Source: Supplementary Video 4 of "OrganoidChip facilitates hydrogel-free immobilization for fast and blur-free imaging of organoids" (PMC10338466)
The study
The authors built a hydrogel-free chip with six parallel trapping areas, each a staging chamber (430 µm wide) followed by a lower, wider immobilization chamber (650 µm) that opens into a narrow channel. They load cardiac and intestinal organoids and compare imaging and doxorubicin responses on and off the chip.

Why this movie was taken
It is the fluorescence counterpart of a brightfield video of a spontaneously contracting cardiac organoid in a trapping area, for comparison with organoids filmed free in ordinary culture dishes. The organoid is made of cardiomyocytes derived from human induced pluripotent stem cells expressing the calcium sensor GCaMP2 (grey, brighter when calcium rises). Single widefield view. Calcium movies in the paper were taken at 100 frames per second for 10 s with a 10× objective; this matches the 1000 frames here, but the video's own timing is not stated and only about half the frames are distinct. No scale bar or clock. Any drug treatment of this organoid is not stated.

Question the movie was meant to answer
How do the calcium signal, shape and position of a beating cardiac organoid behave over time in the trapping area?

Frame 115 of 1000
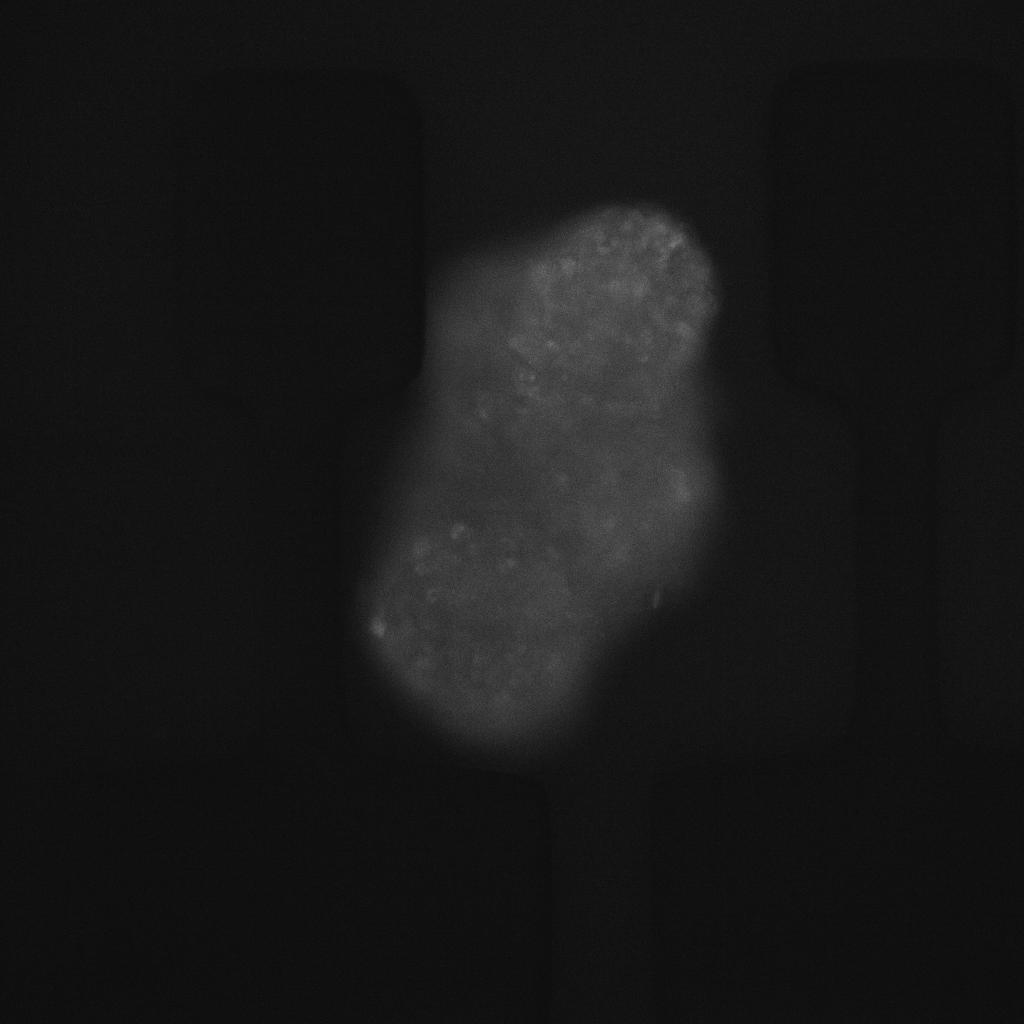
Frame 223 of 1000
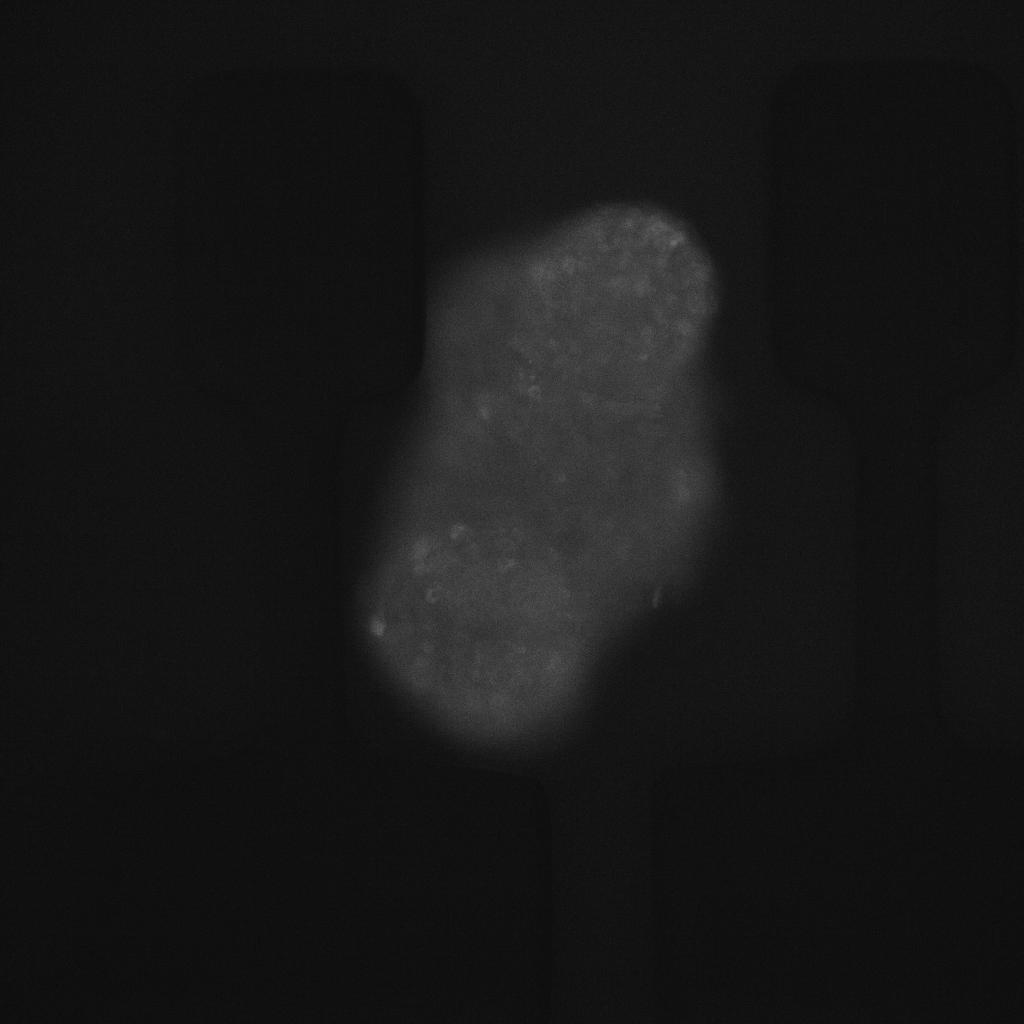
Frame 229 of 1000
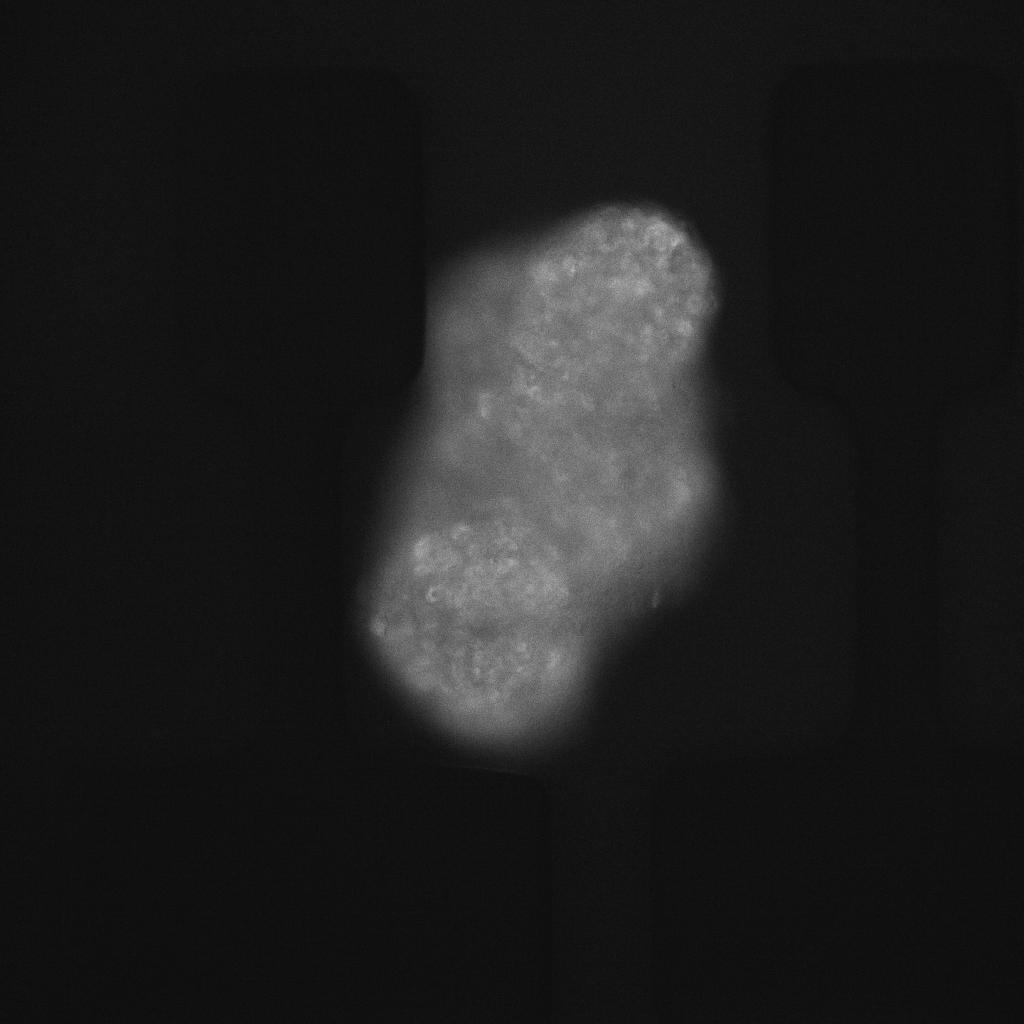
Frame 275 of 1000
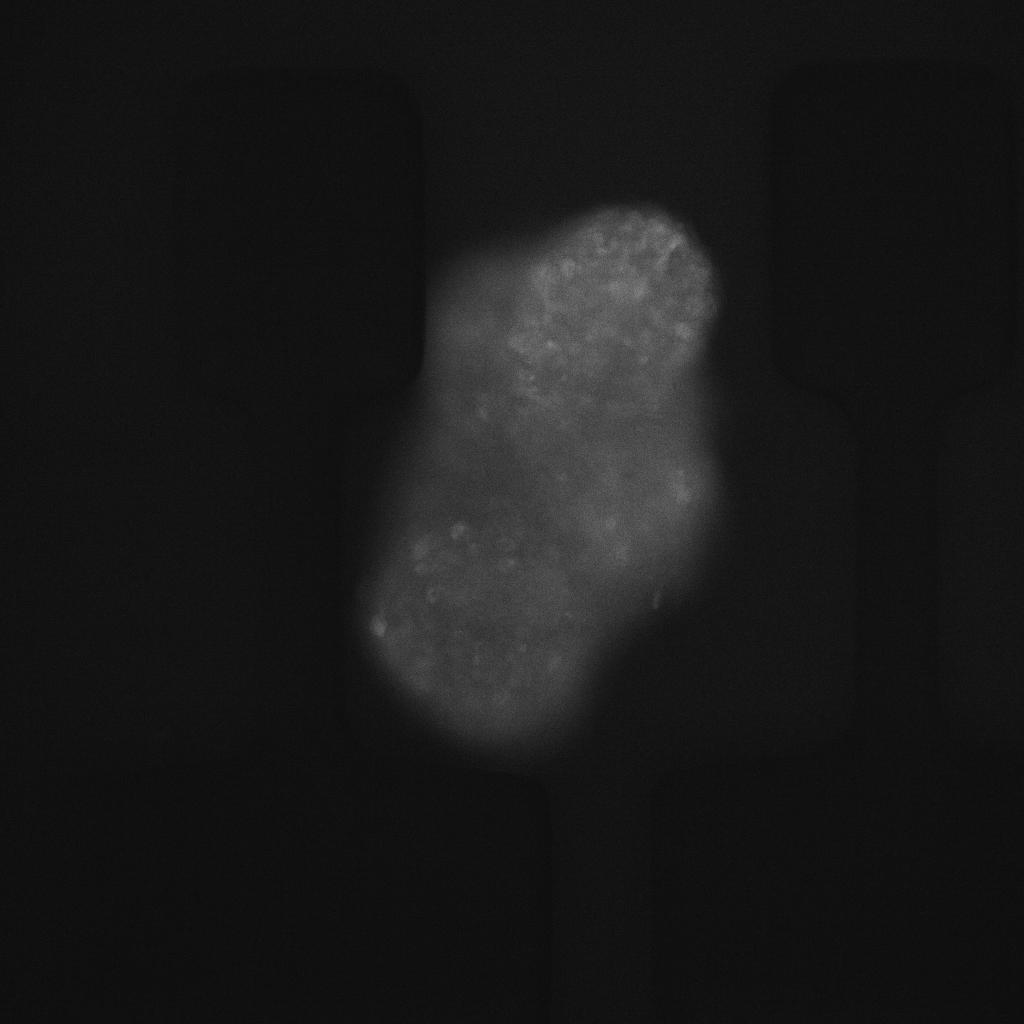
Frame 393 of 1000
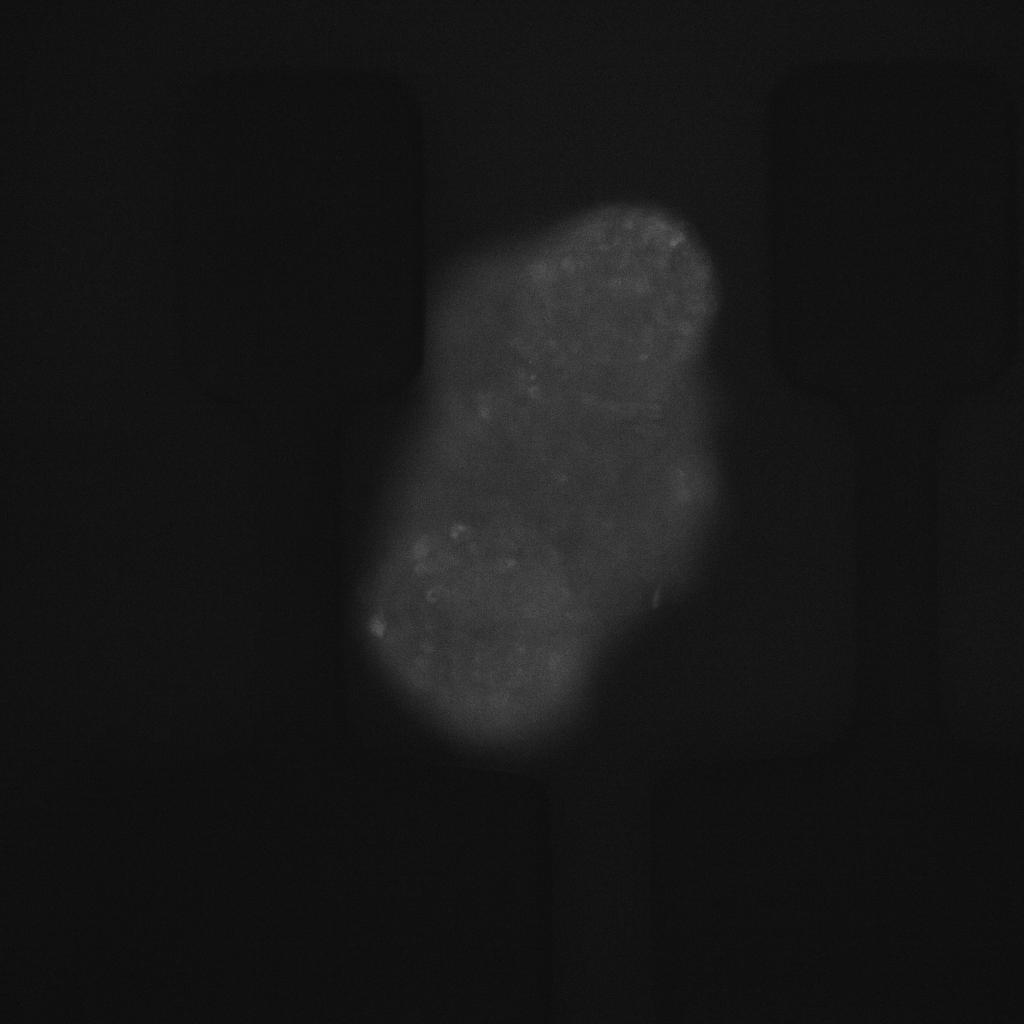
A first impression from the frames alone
The duration border is sharp, apparently only a few cell diameters wide, although excitation crosses it every beat. A small cluster on the wall side of the upper lobe's base is bright in the upstroke (61, 229, 745, 915) but loses prominence at 86, 257, 428, 770 and 941, while cells a short distance inside the upper lobe are at their brightest. In well-coupled heart tissue, gap-junction current smooths differences in repolarization between neighbours. Inference: coupling across the border is weak but sufficient to pass each beat, or the difference lies in calcium release rather than voltage. A steep gradient of this kind would also be a possible substrate for alternans or conduction block at faster rates.

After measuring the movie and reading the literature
Beating heart organoid has two calcium timing zones
In one beating lab-grown heart organoid, calcium falls about a tenth of a second sooner in one half than in the other on every beat, but the change between the halves looks like a slope more than 100 micrometres wide in this blurred view, and how sharp the real edge is cannot be told.

How sharp the border is cannot be read from this film, and the evidence leans against 'a few cells'. The tests that would establish weak coupling (voltage, pacing, staining) do not exist here.

What is seen, in one organoid over six beats, is that it does not relax as one unit. Calcium in the lower lobe and wall-side waist falls early (half-height width about 310-340 ms), while the upper lobe and right bulge stay high longer (about 405-430 ms). The map repeats from beat to beat (correlation 0.993-0.994). Times assume 10 ms per file frame, as Fig 1a suggests.

The first reader's visual cue is real. The small wall-side cluster matches the upper lobe in brightness at 4 of 4 upstroke frames and drops to about 0.63 of it at 5 of 5 later frames. It moves under a pixel and does not lose its resting contrast, so it is not slipping out of focus.

The word 'sharp' fares worse. Across the internal border, duration climbs smoothly, 10-90% over 139 um, and 171 um beside the wall. Haze could smear an edge, so I subtracted it from 44 in-focus puncta: medians run 319, 346, 387, 402 ms in 30 um bins (n = 8, 3, 6, 8). A step was the best fit in 0 of 40 bootstraps. The puncta scatter, though, and simulation shows that a width near 40 um would be mistaken for a step about a quarter of the time, so the puncta give only a lean. An earlier version of this test wrongly included organoid-rim puncta and is withdrawn. The named cluster is itself intermediate. Near the wall, border signals are better described as sums of the two flanking waveforms than as intermediate ones, which points to overlap in depth or scattered light and could hide a steeper edge.

Weak coupling is thus untested, neither shown nor refuted. Phenotype, calcium handling or coupling could each produce the difference. Brightfield contraction of the same organoid showed no clean two-zone split.

The paper pictures the effect without describing it: in Supplementary Fig S1 a late thumbnail keeps the upper lobe and bulge bright after the lower lobe dims. Its analysis averages over the organoid. A close precedent exists: voltage mapping found separate long and short regions, about 100 ms apart, in human stem-cell clusters, with two groups in 14 of 32 (PMC4700458). This is a real but modest new case of that heterogeneity, in calcium and in one organoid.

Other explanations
1. An abrupt border (about one to three cells) with weak coupling: about 12%. For: near-wall waveforms are mixtures, so blur could hide an edge; puncta statistics do not exclude about 40 um. Against: step best in 0 of 40 bootstraps; intermediate puncta. On coupling there is no direct evidence. Cluster-to-upper-lobe shift at 20% rise is about 7 ms, confounded by slower rise.
2. Short- and long-duration tissue overlapping in depth at an oblique interface: about 35%, compatible with the best explanation. For: near-wall mixing. One widefield plane cannot settle it.
3. Cluster dims by motion or focus: under 5%.
4. Chamber contact or height step sets the border: about 10%. For: the border's wall end lies near the chamber corner that touches the organoid. Against: border oblique, ceiling step straight and horizontal. No off-chip film of this organoid.
5. Activation-sequence electrotonic shortening in uniform tissue: under 5%. PMC4700458 puts it at 10-20 ms, against about 110 ms here.

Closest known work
PMC4700458 (opened, keyword passages): voltage mapping of human embryonic stem cell cardiac clusters. Same: single clusters with spatially separate long- and short-duration regions, differences of about 100 ms, cells alike over about a hundred microns, two waveform groups in 14 of 32 clusters, smooth activation; it too warns that scatter and depth integration limit resolution. Differs: voltage, plated clusters paced at 90 bpm, no border-width measurement in the passages read. Left as new: the same kind of pattern in calcium, in one trapped, spontaneously beating 3D hiPSC organoid, with an upper bound on border width.
Seen only as abstracts, not opened: PMC6320359 (models of tissue with mixed phenotypes); PMC4290493 (calcium kinetics in adjacent mouse myocytes).

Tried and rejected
- My first two puncta analyses measured distance to any edge of the long-duration mask, so organoid-rim puncta were wrongly counted as border puncta. The distance profile in a check used the same kind of mask distance. All three are superseded by a check, which uses the internal border only. A check had looked like a step (277 ms n=4, 399 ms n=8).
- Puncta outliers against a clean ramp remain, e.g. 216 ms at -29 um and 405 ms at 0 um.
- The noise-free simulation separates sharp from graded borders; with realistic scatter the power is limited.
- One global waveform pair misfits the bulge side; local references used instead.
- Brightfield displacement durations in Video 3, mostly 300-480 ms, show no clean two-zone split; patches are noisy and mechanically coupled. This does not support a contraction counterpart.
- Video 2 traces failed.
- No alternans or block in six spontaneous beats; not a test of faster rates.

